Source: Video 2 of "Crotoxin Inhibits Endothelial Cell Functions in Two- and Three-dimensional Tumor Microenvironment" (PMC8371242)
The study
The authors treat t.End.1 cells, a mouse endothelial line derived from a thymus hemangioma, with crotoxin, the main toxin of the rattlesnake Crotalus durissus terrificus, and test growth, adhesion, migration and tube formation in culture.

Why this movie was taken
It is the treated half of a pair; Video S1 should be the untreated control. Cells at low density on a flat coating of type I collagen and fibronectin were given 50 nM crotoxin for 1 h, washed, then filmed in fresh RPMI medium with 2% serum. The view is a single panel of unstained cells in grey transmitted light, with no fluorescent marker. The methods give a 10x objective and one image every 5 min; the text describes 8 h of culture for this video, but the exact span of this file is not stated. No clock or scale bar is visible in the frames shown.

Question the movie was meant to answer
How does an endothelial cell pretreated with crotoxin change shape, extend protrusions and move over time?

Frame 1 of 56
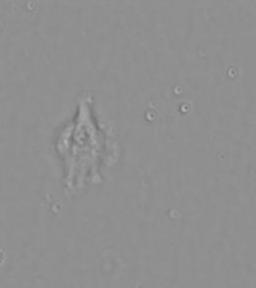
A lone t.End.1 endothelial cell is attached and spread on collagen I and fibronectin, with no neighbour touching it, so its shape comes from its own cytoskeleton and grip on the matrix. Normally such a cell crawls by polymerising actin into thin lamellipodia. Integrins anchor these to the matrix through focal adhesions, while actomyosin contraction pulls the body forward and frees the rear; Rac, Rho and Cdc42 keep the steps coordinated.

Crotoxin pairs a phospholipase A2 with an acidic chaperone subunit. Because it was washed out after 1 h, the movie tests its lasting effect on this cycle, whether through membrane lipids, integrin signalling or actin control.

At the start the cell is elongated and polarised. One end narrows to a stalk with taut, concave edges, which suggests tension between adhesion sites. The opposite end is broad and drawn into several ridges, probably adherent protrusions or retraction fibres, and thin lamella-like sheets flank the body. The granular, thicker centre probably holds the nucleus and crowded organelles. The cell is neither rounded up nor visibly blebbing, so the toxin has not caused gross detachment. A single frame cannot show which end leads, and without the control this shape cannot be attributed to crotoxin.

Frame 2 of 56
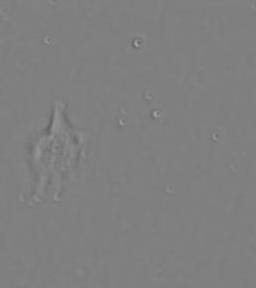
The cell is remodelling its edges while staying anchored, and it has barely travelled. Most of its apparent displacement is a shift of the field, because a cluster of nearby particles moves with it by almost the same amount. Measured against that cluster, the stalk tip stays nearly fixed, while the granular centre and especially the ridged end lie slightly farther from it, so the cell has lengthened a little.

The stalk keeps its taut, concave sides, consistent with continued tension against a firm attachment. The ridges now look like two more distinct, foot-like extensions, probably adhesion-supported protrusions. On one flank, the rounded thin sheet has become a narrower, angular shoulder, which suggests local lamellar retraction between adhesion points, although weaker contrast makes thin edges harder to judge.

Protrusion and contraction therefore probably both remain active after toxin washout. The ridged end is a candidate front, but one modest extension does not establish persistent migration.

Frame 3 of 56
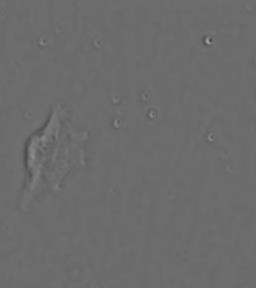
The cell is reorganising its polarity, from an axis running along its length toward one running across it. The granular cell centre, probably around the nucleus, has shifted to one flank, and that margin has become a smooth, thick, sharply bounded edge, suggesting contractile actomyosin there. The opposite flank, facing the particle cluster, is now a broad, thin, lamella-like sheet. After allowing for another field shift, its outer edge has moved outward at least as far as the cell body has moved the other way, so the sheet widens both by real spreading and by the body drawing back from it. A faint sheet also seems to fill the stalk's concave side on this flank, consistent with local actin-driven spreading, though a focus change could exaggerate the contrast.

At the ridged end, one foot has shortened toward the body while the other side persists as a faint tapering tail, so adhesions there are probably turning over unevenly. This weakens my earlier choice of the ridged end as the front; the thin flank is now the better candidate, although the body itself has moved away from it, not toward it.

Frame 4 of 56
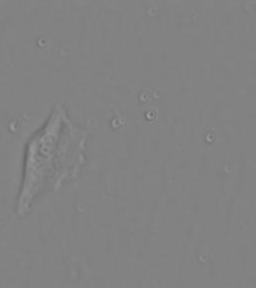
The cell is lengthening again along its original axis while holding its thin flank in place, so last interval's turn toward a crosswise axis was only partial. The particle cluster barely moved, so these changes belong to the cell. The tail that had been a faint taper is now a thick, well-defined arm reaching slightly farther out, probably because cytoplasm flowed into a process that was still attached. The smooth flank has straightened from a bulge into a long edge running down to the tail tip, as expected of a contractile margin pulled between two firm adhesions.

The thin flank's outer limit has not advanced. Its margin shows short thickened ridges, possibly ruffles where the lamella lifts or folds instead of gaining new adhesion. The sheet beside the stalk is more clearly bounded, supporting real spreading there. A rounded region with dark spots in the cell body is probably the nucleus with nucleoli. The cell is changing shape without net migration.

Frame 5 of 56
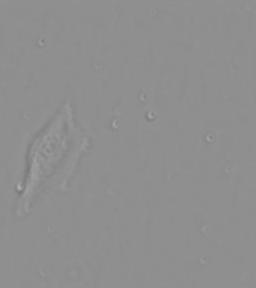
The cell is shifting its weight toward the stalk and the thin flank while its tail stays anchored. The lasting particles hold still, so this is real body movement, and it recovers part of the ground the body lost when it drew away from this flank at frame 3. The stalk tip has moved sideways toward the particle cluster, so that end is not the fixed anchor I took it for; its adhesions are probably turning over, with new grip on one side and release on the other. The granular centre and the upper part of the smooth flank have followed, tilting the cell's axis.

The tail tip remains in place, but the arm has thinned and now ends in two faint strands, as if contraction is drawing cytoplasm back toward the body before the adhesions let go. The thin flank has lost its middle ridges and straightened between two slightly advanced corners, suggesting tension between adhesion points rather than broad protrusion.

The bright dot beside the tail could be a bleb, but is more likely drifting debris.

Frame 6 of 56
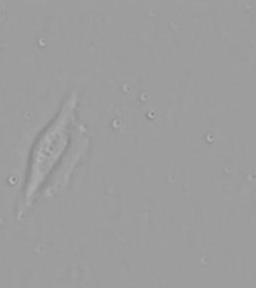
The cell is stretching into a spindle, extending its stalk while the tail still grips the matrix. The surrounding particles hold still, so the stalk's clear advance is real; actin-driven extension with new adhesion at the tip is the likely cause. The tail's faint end stays close to its old position, while the thicker cytoplasm above it narrows to a point. My suggestion that the tail was nearing release is therefore not borne out yet.

The thick body now has a distinct boundary on both sides, separating it from the thin flank sheet. Cytoplasm has probably gathered along the long axis under actomyosin tension, although sharper focus may exaggerate this border. The sheet's outer edge has barely advanced, but its two bright corners lie farther apart, suggesting that its adhesions are being remodelled along the flank. The probable nucleus has hardly moved, so this is elongation more than whole-cell migration.

The bright dot has separated from the tail, supporting debris over a bleb.

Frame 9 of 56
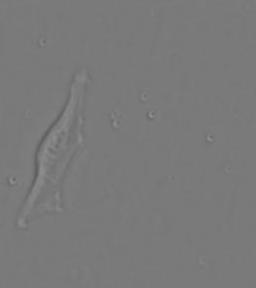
The cell is stretching along its long axis while giving up ground on its thin flank. The stalk tip advances in every frame and ends in a small blunt pad, probably a little actin-rich lamella gripping fresh matrix. The tail does not release: its faint end fills with cytoplasm, briefly broadens, then narrows to a compact foot at or slightly beyond its old position. This weakens my earlier suggestion of imminent tail retraction.

The middle of the flank sheet draws inward early, while its corner near the tail later moves outward. The margin between them becomes a concave arc, as expected when contractile actin pulls between adhesions. The flank is therefore no longer the likely front. The border between body and sheet has faded, so the earlier gathering of cytoplasm was transient or partly a focus effect.

The probable nucleus follows the stalk only slightly. Protrusion clearly continues after toxin washout, but with both ends attached it mostly lengthens the cell rather than carrying it away.

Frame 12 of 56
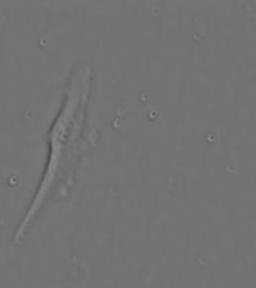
The cell is becoming more clearly asymmetric, with a broadening stalk end and a thinning tail, and its body is beginning to follow the stalk. The stalk's blunt pad first forks, then becomes a wide, faint sheet, probably because short actin-driven protrusions merged or filled in to form a lamella; it now looks the likeliest front. The probable nucleus shifts modestly toward it while the particles hold still. The smooth flank draws inward and kinks beside the nucleus, consistent with contraction and release of its side adhesions.

The tail narrows from a thick arm to a slender process, suggesting that cytoplasm is leaving it. Yet its tip moves outward at each step, so it is not simply a passive, fixed rear; some protrusion or new attachment probably persists there. The flank corner near the tail pulls back toward the body, leaving faint patches around a barely visible sheet, which may be very thin rather than gone. The cell still lengthens more than it migrates.

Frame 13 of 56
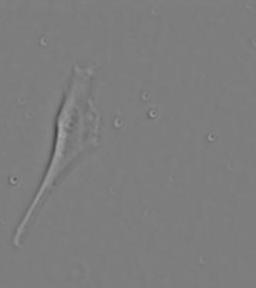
The cell body is now moving forward while both ends stay attached. The probable nucleus and the kinked smooth flank beside it shift together toward the stalk and thin flank, well beyond the particles' slight drift. Actomyosin contraction probably pulls them toward the adhesions built ahead. Because the kink travels with the nucleus, it more likely marks the bulging body than a fixed adhesion.

The tail thins further as its tip holds or creeps slightly outward, so cytoplasm is leaving a process that still grips. The faint patches beside the tail are gone, and a taut edge now runs from the remaining flank corner to the tail. That part of the sheet has therefore retracted, not merely thinned as I allowed earlier.

The stalk's lamella has stopped advancing and squared off between two bright corners, while the remaining flank margin thickens into ridges; both may be ruffling. The treated cell can still translocate its body, but its rear has not released.

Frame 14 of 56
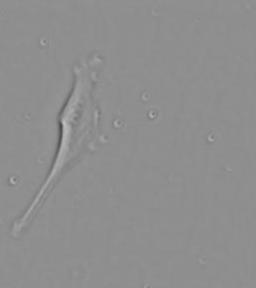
The cell is advancing at its stalk end and beginning to give up its rear, the first interval in which both happen together. The tail tip, which had held or crept outward, pulls back toward the body while nearby particles barely move. It ends in a broader, slightly frayed foot, so some adhesions have probably failed under actomyosin tension while others still grip. One retraction does not yet mean full release.

Ahead, the stalk lamella renews protrusion unevenly: the corner nearer the thin flank reaches well forward and the other stays put, tilting the front. The probable nucleus moves again toward the stalk and flank, more than the kink behind it, which shifts mainly sideways and sharpens into a notch. The kink may therefore mark the body's rear shoulder, where tension from the tail meets the nuclear region, rather than simply bulging with the nucleus. Two small spots at the lower flank corner could be new ruffles or settled debris.

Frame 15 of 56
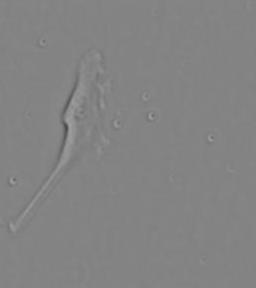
The cell is now spreading its thin flank sideways while the body keeps moving both sideways and forward. With the surrounding particles almost still, the flank margin between the stalk and nuclear region steps outward, behind a ragged line of ridges. This suggests renewed actin-driven lamellar protrusion with ruffling. Of the two spots at the flank's lower corner, the inner one travels outward with the margin, which favours a ruffle or small protrusion, while the outer one hardly moves and could still be debris. The flank is again part of the front, so my earlier dismissal of it was premature.

The probable nucleus moves toward the flank and also on toward the stalk, whereas the notch behind it shifts only sideways and deepens. The nucleus is therefore still being drawn away from its rear shoulder, probably by contraction pulling toward both protrusions. At the stalk, the lagging corner is absorbed and the leading one becomes a single rounded lobe, only slightly farther forward.

The tail thins over more of its length as cytoplasm probably drains into the body. Its frayed foot compacts into a small knob near the same place, so partial detachment has not become full release.

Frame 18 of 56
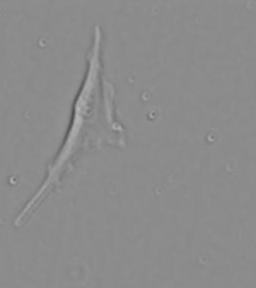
The cell is concentrating its sideways protrusion in one thin flank while its long axis tightens into a spindle. The particles mostly hold still, so the changes are real. The stalk tip advances in each frame, by the smallest step at frame 18, while its rounded lobe shrinks to a blunt pad and then a slender point. The sheet beside it has withdrawn, so the stalk looks more like a narrow process extending under tension than a broad leading lamella.

The lower flank steps outward into a roughly triangular sheet, probably by actin polymerisation. It reaches the nearest particle, which until then had kept its place; the spot brightens and is displaced along the edge, consistent with contact. The ridge behind that edge is probably a folded ruffle.

The notch is deepest at frame 16 and travels toward the stalk with the nucleus, then smooths away as the body margin moves toward this sheet. The nucleus slips back slightly toward the tail at frame 18 but ends modestly closer to the sheet. This favours the notch being a transient contour of contraction, not a stable rear shoulder. The tail tip withdraws slightly while its upper part refills and sprouts small side projections, so my idea of steady drainage no longer holds. It is still not clearly released.

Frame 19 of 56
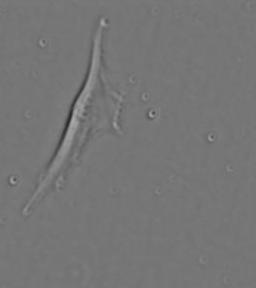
The cell is pulling in its rear while its stalk keeps advancing, and this time both ends clearly shift along the long axis. The particles hold still as the tail tip withdraws in the largest rear step noted so far, leaving no obvious strand behind. Adhesions there probably failed under actomyosin tension, though the tip still narrows to a compact foot that may be gripping. The stalk tip advances by less and now carries a small bright knob, perhaps a compact ruffle or a piece of debris picked up. The probable nucleus does not follow, so the body has not yet translocated.

The flank shifts its protrusion toward the stalk: the upper margin steps outward behind a ragged row of ridges, probably ruffles, while the lower corner retracts into a concave edge. The triangular sheet was therefore short-lived. The bright spot where the flank met a particle is now an elongated streak along this margin, and the particle can no longer be told apart from it; a ruffle folded against the particle would explain both.

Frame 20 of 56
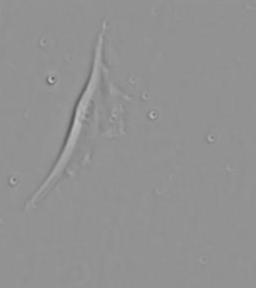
The cell is moving sideways toward its thin flank while its rear keeps retracting. The flank's upper corner reaches outward as a pointed extension, and the tight row of ridges gives way to fainter, scattered ones. Ruffles have probably flattened or dispersed as the lamella spread, though lower contrast may exaggerate their fading. The particle that the flank had met is now missing from its long-held place, and a small round spot lies slightly inside the sheet. The cell has therefore probably pulled the particle loose and may be carrying it rearward on its actin flow. Small projections also appear farther out beside the lower body, so protrusion may be restarting where that margin had become concave.

The lower body shifts clearly toward this flank and the nuclear region follows slightly, more than the particles drift, consistent with actomyosin pulling the body toward its adhered sheet. The tail withdraws again, leaving a faint, splayed foot. Two successive retractions suggest that rear adhesions are failing progressively, but release looks incomplete.

The stalk tip has stopped advancing. Its bright knob is gone, leaving a thin point, so the knob was transient: a ruffle that collapsed or debris that left. The flank is now the more active front.

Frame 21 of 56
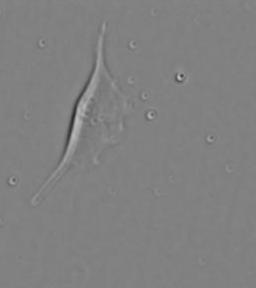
The cell is consolidating its thin flank into a broad leading lamella while its rear keeps retracting. The scattered flank protrusions now form one roughly triangular sheet. Its upper margin runs as a nearly straight edge from the stalk base to the corner, consistent with tension between adhesions, although stronger contrast may make it look more continuous. The pointed extension has blunted with little advance, while the larger small projection beside the lower body has moved outward to become a new corner. This supports renewed protrusion there, with a concave margin between the two corners.

The tail withdraws for a third successive interval, and its splayed foot rounds into a compact knob, so the remaining adhesions are probably failing or sliding rather than releasing at once. The lower body follows toward the flank, but the nuclear region hardly moves. Two small round granules now lie in the sheet beside the nucleus. One may be the dislodged particle, carried farther inward by rearward actin flow; organelles spreading in, or macropinosomes formed by ruffles, are also possible. The stalk tip stays put, leaving the flank as the active front.

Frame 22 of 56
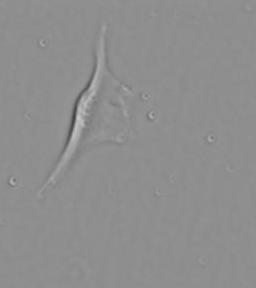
The cell is drawing in its length and committing more of its protrusion to the flank, where the lamella has reorganised into a squarer sheet. The lower outer part of the sheet has spread outward, with a small ruffle-like ridge at its corner, while the projection nearer the tail that became a corner last interval has been withdrawn. A clean edge now runs from the body to the new corner, as expected of a margin held taut between adhesions. The upper corner reaches about as far out as before but thickens into a ridge, probably a ruffle; a small particle that lay just beyond it is no longer visible, so the ridge may have gathered it up.

The tail withdraws for a fourth interval, its knob giving way to a thin, faint tip with a small side projection, and the stalk tip pulls back slightly too. Beside the nuclear region the smooth flank bulges below a renewed notch, supporting a transient contour of contraction. The granules in the sheet are no longer distinct, while the body's inner edge is more textured, so they may have joined the crowded cytoplasm there, or the membrane has folded. The nuclear region itself barely advances.

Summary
A t.End.1 cell crawls by pushing out actin-rich sheets, gripping matrix through integrins and using actomyosin tension to bring the body and rear forward; the molecules are inferred from other work. The notes follow frames 1–22 of 56. No clock is shown: frame 22 is about 1 h 45 min if each frame is one 5-min acquisition, or about 3 h if the file spans 8 h.

In frames 1–5 the cell remodelled its edges with little net travel, its body shifting away from the thin flank and then partly back. In frames 6–12 it stretched: the stalk advanced while the tail held or crept outward. The body began following by frame 12 and moved clearly in frames 13–16. The tail first pulled back at frame 14, and the flank spread again at frame 15. Within these frames the cell was longest at 17–18, about 2.3 times its frame 1 length. In frames 19–22 the tail withdrew at every step, the stalk stalled after frame 19, and the flank sheet became the main protrusion. The flank also reached a fixed particle at frame 18, which was gone from its place by frame 20.

Later, the tail end re-extends and collapses more than once (longer again by frame 29, drawn in by 35, long by 42, drawn in by 44). The stalk grows past the edge of the view by frame 40, and the flank keeps renewing its sheet.

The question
The movie answers it partly. After crotoxin washout this cell still protrudes, contracts and moves. It goes from a compact, ridged shape (frame 1) to a long spindle (frames 13 and 18), then a shorter cell with a broad flank sheet (frame 22). Between frames 5 and 22 the nuclear region moved about two fifths of the cell's frame 5 length while reference particles stayed nearly still. Progress was uneven because the front alternated between stalk and flank, and rear retraction came late.

The cell in Video S1, taken as the untreated control, also elongates, changes front and keeps a long tail, which breaks and leaves a piece behind near the end. From frame 3 to the last frame, each nucleus ends roughly one and a quarter of its cell's own frame 3 lengths away. The treated cell differs mainly in travelling largely sideways behind a broad flank sheet. With one cell per condition, and the time scale of each file uncertain, neither that difference nor the similar displacement can be credited to crotoxin.

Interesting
1. The stalk and flank alternate as the front (frames 12, 15, 19–22). They may compete for Rac activity or actin, so polarity never settles. I am confident of the switching, not its cause. A Rac biosensor in many treated and control cells would test it.

2. The tail tip creeps outward while its shaft thins (frames 12–13), first pulls back at 14, then withdraws stepwise (frames 19–22). Persistent rear adhesions may store tension and then slide or fail in turn. The sequence is clear; the mechanism is a guess. The control cell's tail persists too, so this need not be a toxin effect. Paxillin-GFP imaging, with ROCK inhibition or traction-force measurement, could separate slow adhesion turnover from weak contraction.

3. Flank sheets gain ridges and lose corners within a few frames (frames 18–22), and they seem to sweep up particles: one is dislodged at frames 18–20, and another, reached around frame 24, moves inward through the sheet by frame 31. Rearward actin flow is the likely carrier. The granules at frame 21 may be such a particle, organelles or macropinosomes. Confidence is moderate for ruffling and particle transport, low for fluid uptake. Interference reflection or TIRF imaging would test adhesion, tracked beads would measure the flow, and fluorescent dextran would test macropinocytosis.

